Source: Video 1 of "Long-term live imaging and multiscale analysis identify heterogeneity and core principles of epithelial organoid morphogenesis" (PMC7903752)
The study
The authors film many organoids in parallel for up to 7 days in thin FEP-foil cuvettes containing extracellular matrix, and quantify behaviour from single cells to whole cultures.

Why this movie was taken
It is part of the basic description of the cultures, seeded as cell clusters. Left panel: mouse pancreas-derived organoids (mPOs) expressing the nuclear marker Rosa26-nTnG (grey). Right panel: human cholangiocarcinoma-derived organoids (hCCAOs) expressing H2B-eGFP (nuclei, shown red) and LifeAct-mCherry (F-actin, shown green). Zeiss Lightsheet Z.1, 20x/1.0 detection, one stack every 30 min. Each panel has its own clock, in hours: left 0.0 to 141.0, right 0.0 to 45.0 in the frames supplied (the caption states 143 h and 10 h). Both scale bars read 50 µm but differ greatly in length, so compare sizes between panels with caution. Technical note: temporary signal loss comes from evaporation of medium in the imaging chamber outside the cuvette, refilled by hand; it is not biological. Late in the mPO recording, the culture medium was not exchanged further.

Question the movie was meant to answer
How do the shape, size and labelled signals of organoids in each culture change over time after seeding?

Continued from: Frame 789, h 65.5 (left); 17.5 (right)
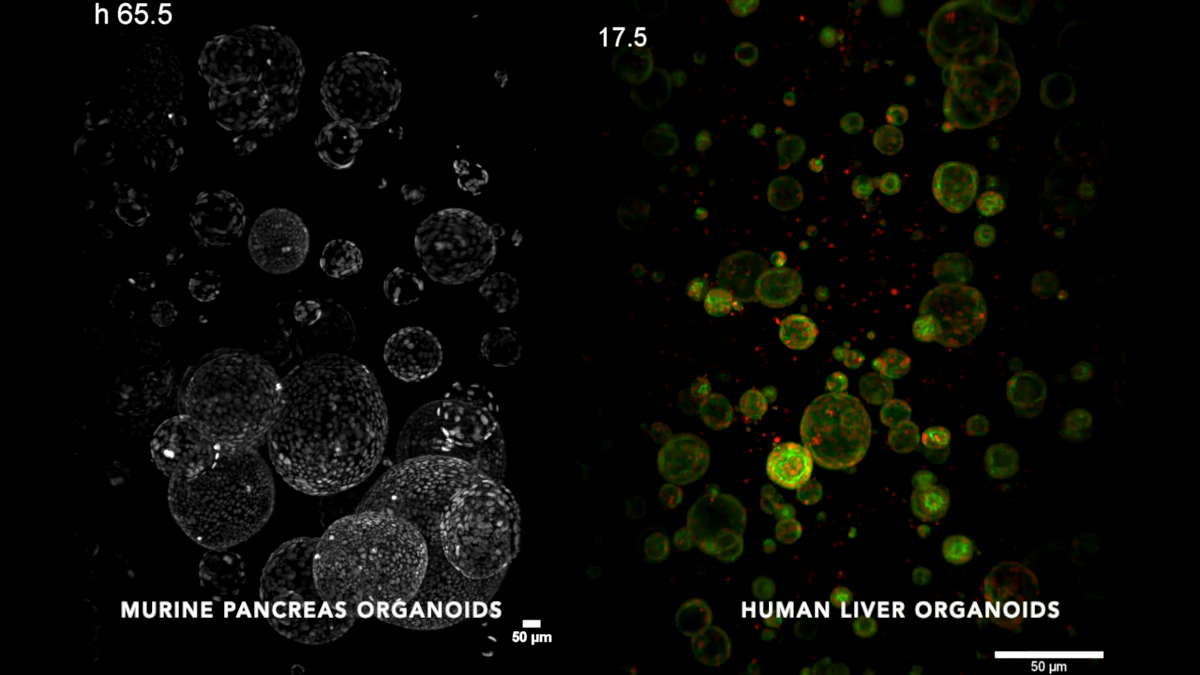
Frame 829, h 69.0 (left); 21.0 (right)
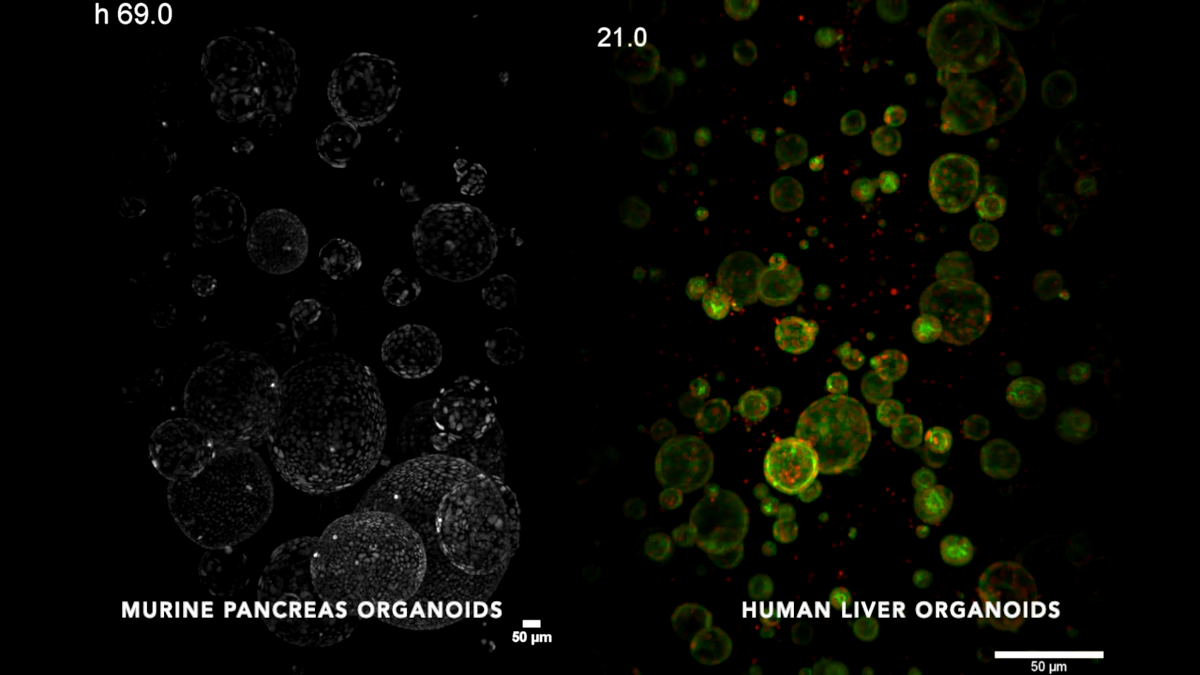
Most mPOs look mechanically steady over these 3.5 h. The central cyst, the densely nucleated sphere, the large lower cysts and the recently collapsed upper-right cyst keep their widths, so fluid entering their lumens must roughly balance leakage and wall tension, with too little time for division to add visible area. One exception begins at the end: the round mPO just right of the lobed top group starts to narrow between 68.5 and 69.0 h, probably losing luminal fluid. nTnG keeps fading, more strongly toward the left of the culture, while the surviving nuclei hold their shell arrangement, again fitting evaporation rather than death. A small cyst overlapping a larger one on the right looks rounder by 69.0 h, its scattered bright nuclei now forming a clearer shell; it may be smoothing its wall, although dimming of the cyst behind could also expose its outline.

The replayed hCCAOs show when the late-opening cyst inflates: between about 17.5 and 21 h it widens by roughly a sixth as its dense LifeAct interior gives way to a bright rim. Secreted fluid has probably opened its lumen and pushed cells outward. Its larger neighbour widens much less, so inflation timing is set cyst by cyst.

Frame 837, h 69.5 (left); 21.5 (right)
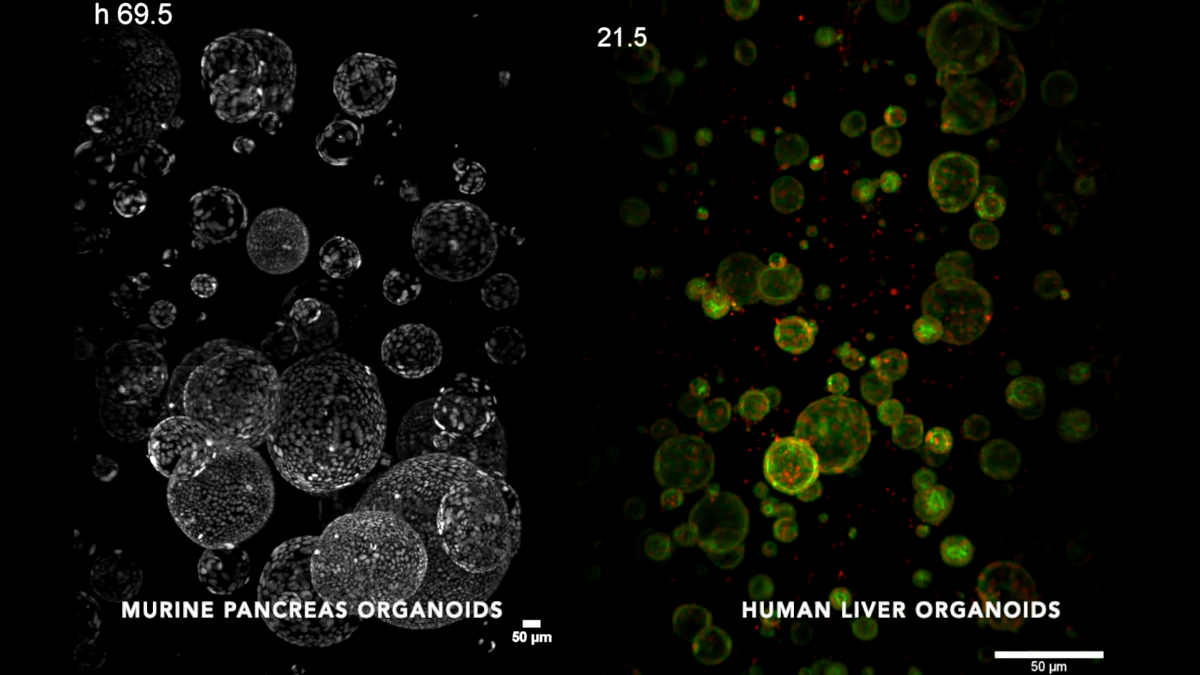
Most mPOs kept their epithelial walls through this second dark interval, but one deflated. nTnG returns across the culture in a single 30-min step, while the central cyst and most neighbours keep the same outlines and nuclear arrangement. Cells could not restore so many nuclei, or so much reporter, that quickly, so medium refilling again explains the recovery. The round mPO just right of the lobed top group is the exception: it is now about a fifth narrower than at 68.5 h, its nuclei crowded and its edge less even, as if its lumen had leaked. Its narrowing began before the refill, so refilling alone did not cause it.

The large cyst at the upper left edge, which could not be judged while dark, still has a broad field of finely spaced nuclei, so it has not collapsed. Within the lobed outline at the top, separate nuclear arcs cross one another, which favours overlapping cysts over a fused lumen, although depth is unresolved. Just left of the central cyst, a second shell reappears behind the nearer one. The small nuclei packed into the lower-left cyst and the larger, wider-spaced ones in the central cyst probably still reflect different balances of division and stretch.

The replayed hCCAOs barely change.

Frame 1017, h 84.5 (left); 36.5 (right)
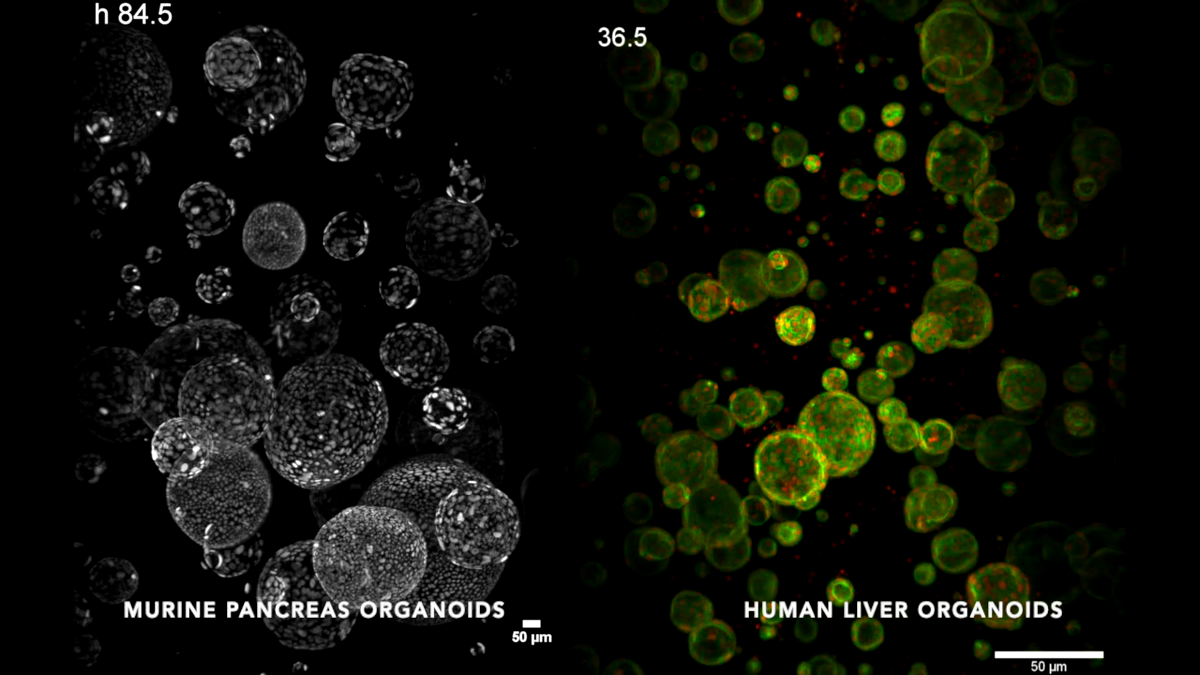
Lumens open and fail cyst by cyst in the mouse culture. A sparsely nucleated mPO left of the densely nucleated sphere narrows by about a fifth between 73.5 and 74.0 h and has almost refilled by 84.5 h. The small mPO to the right of the central cyst deflates between 79.5 and 80.0 h: its shell contracts, its nuclei crowd and brighten, and it stays small while large neighbours keep their size. Both are one-step drops, as expected for local leaks with wall recoil. The mPO right of the top group, deflated at 69.5 h, widens again by about a fifth by 76 h, which is refilling and not new growth. Nuclei in the large shells no longer stream, so rotation has not resumed.

Between 71 and 72.5 h, nTnG almost vanishes from cysts at the right and left edges and behind others, while front cysts stay bright; it returns slowly over many hours. Their shells reappear intact, so this is probably light failing to reach them, not cell loss.

In the replayed hCCAOs, small bodies with a bright LifeAct-lined core turn into hollow cysts; that core is probably apical actin around a narrow lumen, widened by secretion. The late-opening cyst widens by about a third while its neighbour holds its size.

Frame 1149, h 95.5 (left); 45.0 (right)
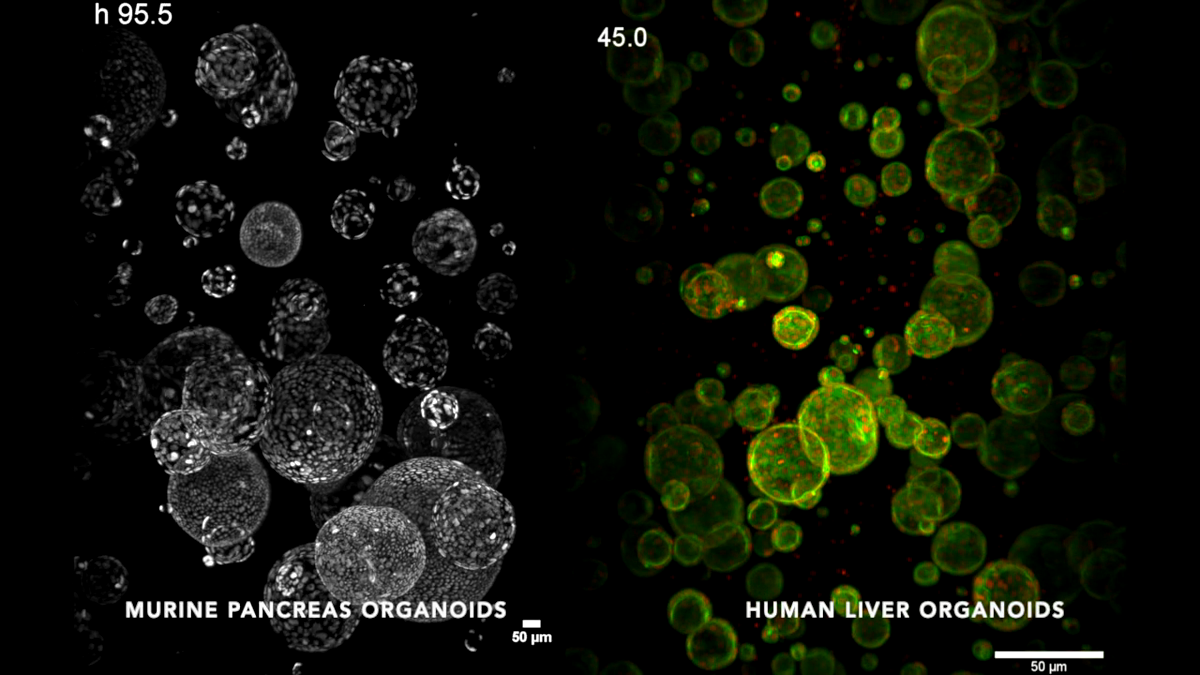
The main event is another collapse of a large mouse cyst that has leaked before. The dim mPO toward the upper right, which dropped and refilled several times earlier, keeps an open, sparse shell through 94.5 h, but by 95.0 h it is over a quarter narrower, with crowded, brighter nuclei and a rough surface. Luminal fluid has probably leaked out and the stretched wall recoiled; cell loss alone would not pack the remaining nuclei this way, and a sphere this much narrower has lost more than half its volume, more than in its earlier drops. The cyst just left of the central one and the rear member of the top group also look less smooth by 95.5 h. That weakens a purely local cause: a shared osmotic or mechanical disturbance is possible, although the central cyst and densely nucleated spheres hold their size. The small mPO that collapsed at 80 h stays compact and shrinks further, so it has not refilled as other cysts did.

The replayed hCCAOs again show slow inflation, the front cyst of the central pair widening by about a tenth while its partner hardly changes, before the clock holds at 45.0.

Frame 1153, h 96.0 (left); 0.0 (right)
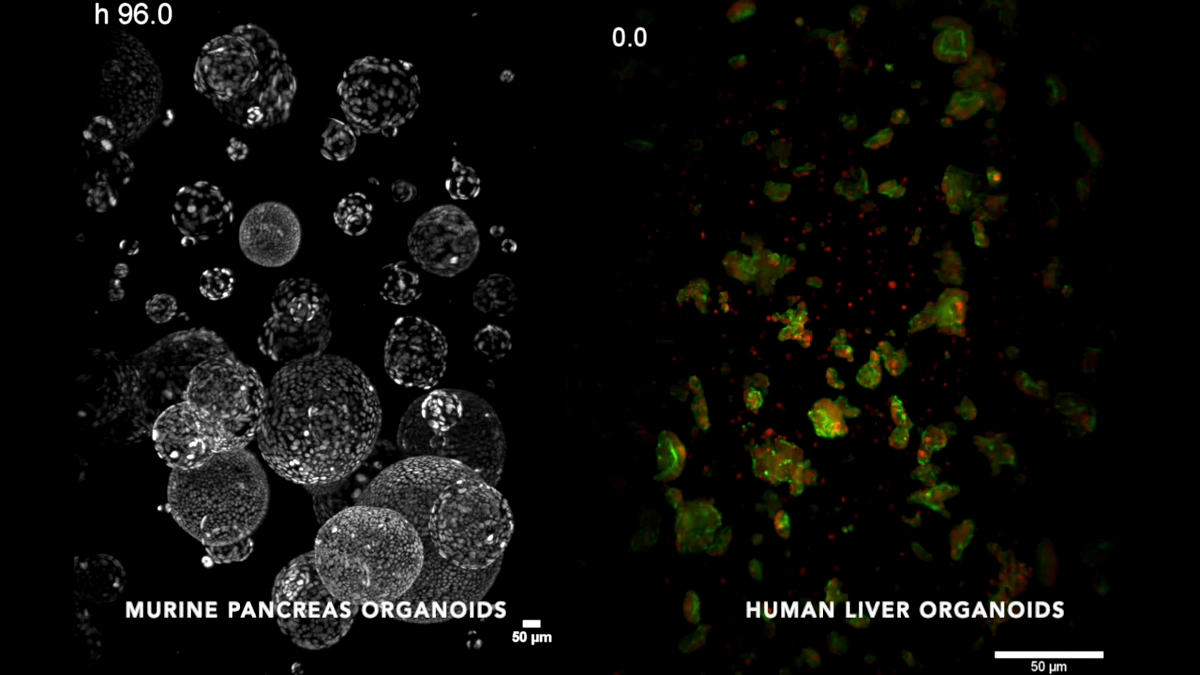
Nuclei shift in every mouse cyst at once in this step, including the central cyst and the densely nucleated sphere that keep their size, so either more time passed than the clock shows or the whole culture was disturbed. Single-step speeds are therefore unsafe here. With that caution, the cyst just left of the central mPO is probably losing luminal fluid: its outline narrows by roughly a tenth, its edge roughens and its nuclei crowd together. The shell behind it also looks less evenly round, though overlap hides much of its wall. The central cyst and the densely nucleated spheres keep smooth, full shells, so any shared disturbance must act on walls that differ in strength or sealing.

The large upper-right mPO that had just collapsed is rounder and about a tenth wider, with a smoother edge, so it is probably resealing and refilling, as after its earlier leaks. The small collapsed cyst to the right of the central one stays compact.

The hCCAO panel has restarted at its 0.0 h angular fragments, so its cysts have not broken apart.

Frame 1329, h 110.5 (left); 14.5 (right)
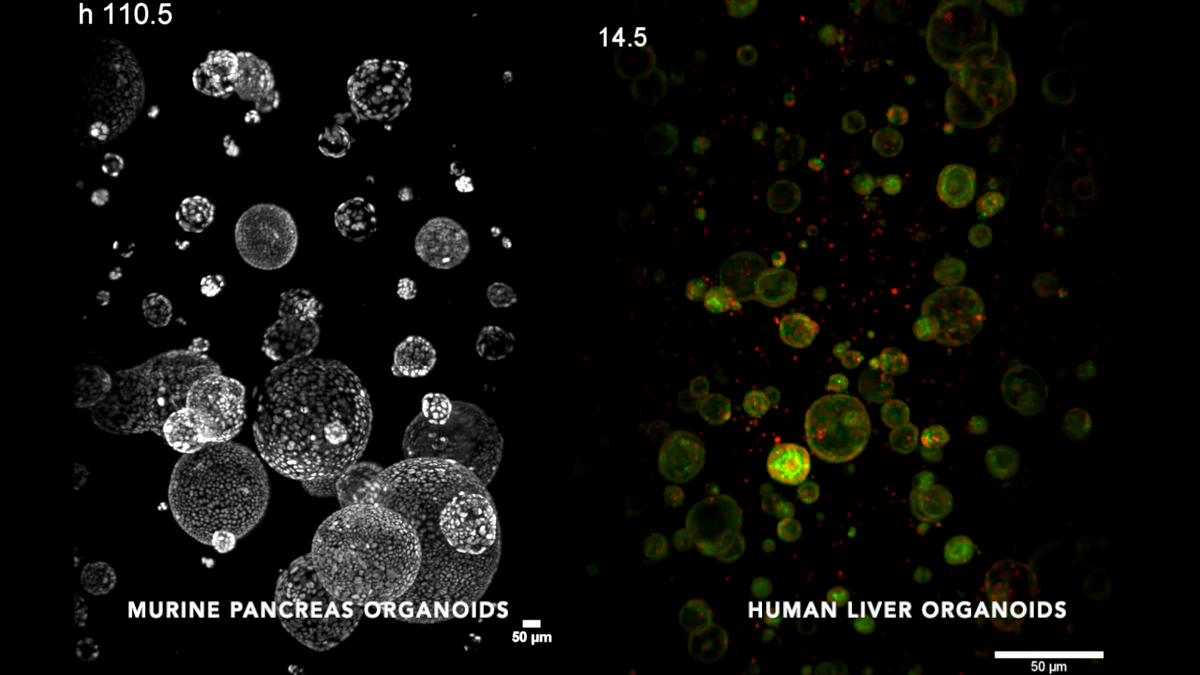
Deflation now spreads through the mouse culture, one cyst at a time. A small cyst below the lower-left sphere is a compact cluster by 98.0 h, the ovoid to the right of the central cyst contracts at about 99.5 h, and the front member of the cluster left of the central cyst at about 105.5 h. The shell overlapping the largest mPO shrinks from 108 h, and the remaining rounded cyst beside the central one by 110.5 h. In each, nTnG-marked nuclei crowd and brighten, as expected if luminal fluid escapes and stretched walls recoil. Earlier leaks were usually followed by refilling; these mostly are not, so secretion or resealing has probably weakened.

The upper-right cyst regains about a fifth of its width until 105.5 h, supporting brief refilling, then drops again at 106 h and by 110 h. Collapses staggered over 14 h argue against the single disturbance I suggested; declining fluid secretion or wall sealing, perhaps as unexchanged medium is depleted, fits better. Densely nucleated spheres keep their size, probably because their crowded walls are less stretched or better sealed; the central cyst shrinks only slightly.

The hCCAOs replay sealing and early inflation.

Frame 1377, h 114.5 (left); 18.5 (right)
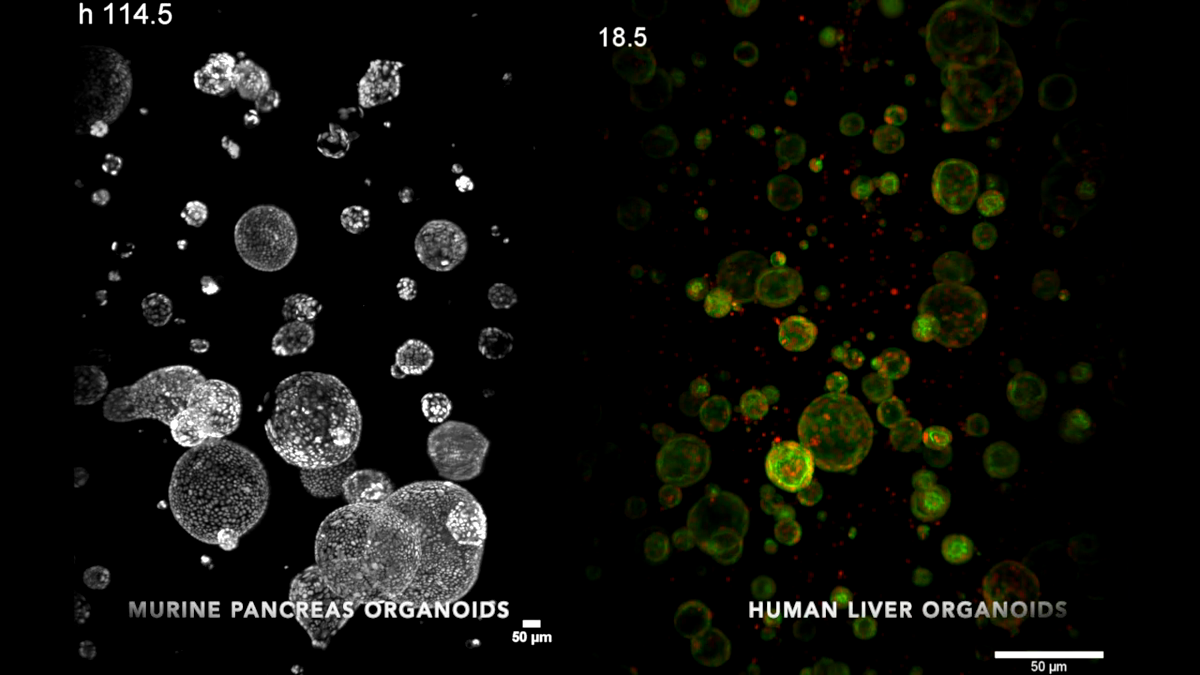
The largest mouse cysts, which had resisted longest, are now losing luminal fluid too. The central mPO narrows steadily from about 111 h, by nearly a fifth in total, and a near-sphere shrinking that much loses almost half its volume. The largest lower cyst starts drawing inward mainly after 112.5 h, so I overstated how well crowded nuclei predict a stable wall; the lower-left sphere, also densely nucleated, still holds its size. The cyst behind the largest one shrinks by more than a third and becomes angular and creased, and the lowest cyst tapers to a point, as if matrix attachments hold parts of a slack wall.

Shrinkage over hours suggests slow leakage or failing secretion rather than rupture, perhaps because cells in unexchanged medium can no longer sustain ion transport. Brighter, crowded nTnG nuclei show walls contracting, not cells vanishing; death is possible but unproven.

The replayed hCCAOs again show the late opener widening.

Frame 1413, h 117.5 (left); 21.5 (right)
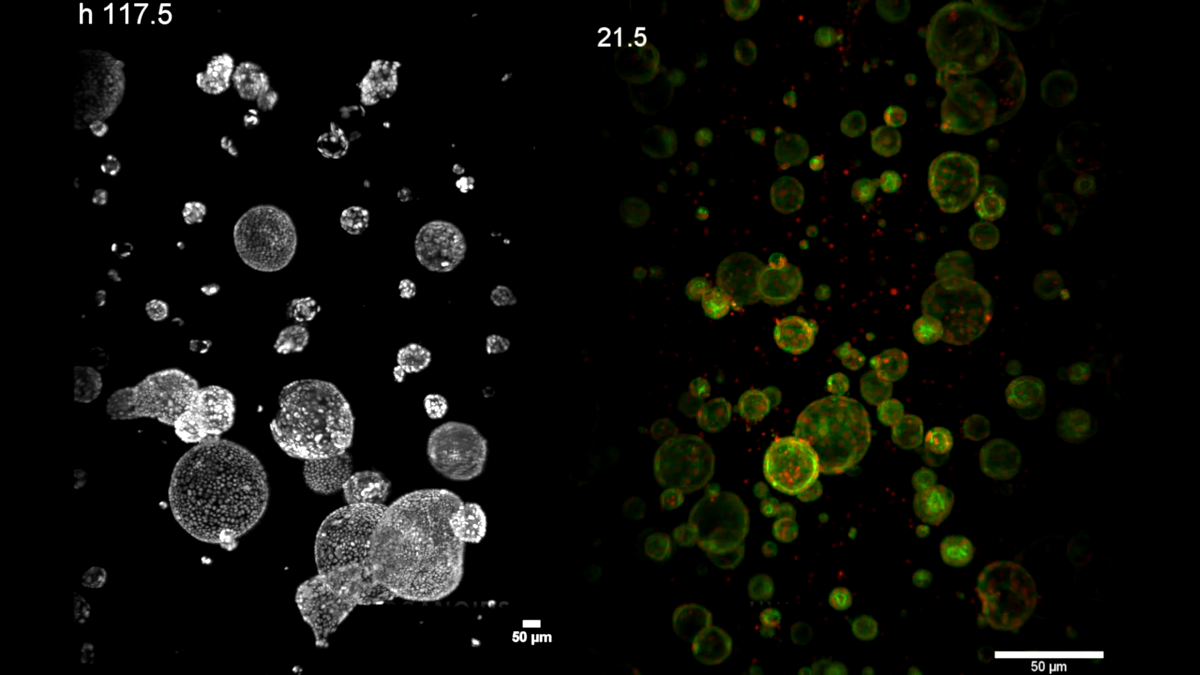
The mouse cysts keep losing luminal fluid, at two speeds. The largest lower cyst narrows by about a fifth and the central mPO by roughly a tenth, both over several steps, which fits slow leakage or failing ion transport. Two small, sparsely nucleated shells, one in the left half of the culture and one toward its right edge, instead become compact between 115.0 and 115.5 h. A small lumen can empty quickly through one leak, so seals may be failing there. The lower-left sphere and the isolated upper mPO still hold their size, so secretion or sealing has not failed everywhere.

Deflation also settles some overlaps. The largest cyst's wall draws back past the small bright shell, which stays in place and now protrudes, and a gap opens between two members of the top group. Both were separate neighbours rather than fused or enclosed. Nuclei remain packed in the shrunken walls, so mass cell loss is not evident.

The replayed late-opening hCCAO widens again by about a tenth.

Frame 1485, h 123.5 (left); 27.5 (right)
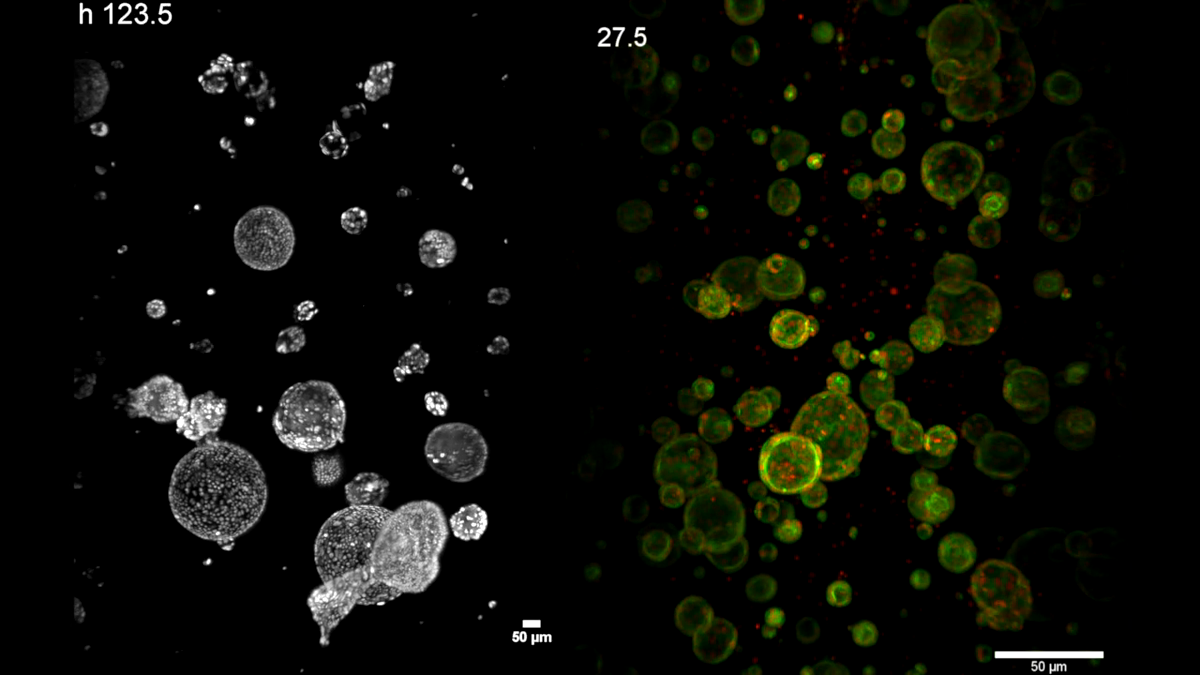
The mouse culture now begins to break up as well as deflate. One small mPO in the top group loosens gradually: its nuclei become patchy from about 120 h, holes open by 121.5 h, and by 123.5 h it is a set of scattered, dimmer nuclei, while its neighbour thins more slowly. A small cluster above and left of the isolated upper sphere has almost vanished. Deflation alone would not remove nuclei, so cells here are probably detaching or dying and losing nTnG; this updates my note that cell loss was not evident, at least for small mPOs.

Larger walls mostly stay continuous while leaking slowly. The largest lower cyst narrows by about a fifth into an oblong, and the central mPO by about a tenth. The small, densely nucleated cyst below it shrinks by over a third, opening a gap that confirms they were separate. The lower-left and isolated upper spheres still hold size, so failure remains cyst-specific.

In the replayed hCCAOs, several cysts keep inflating, including the late opener.

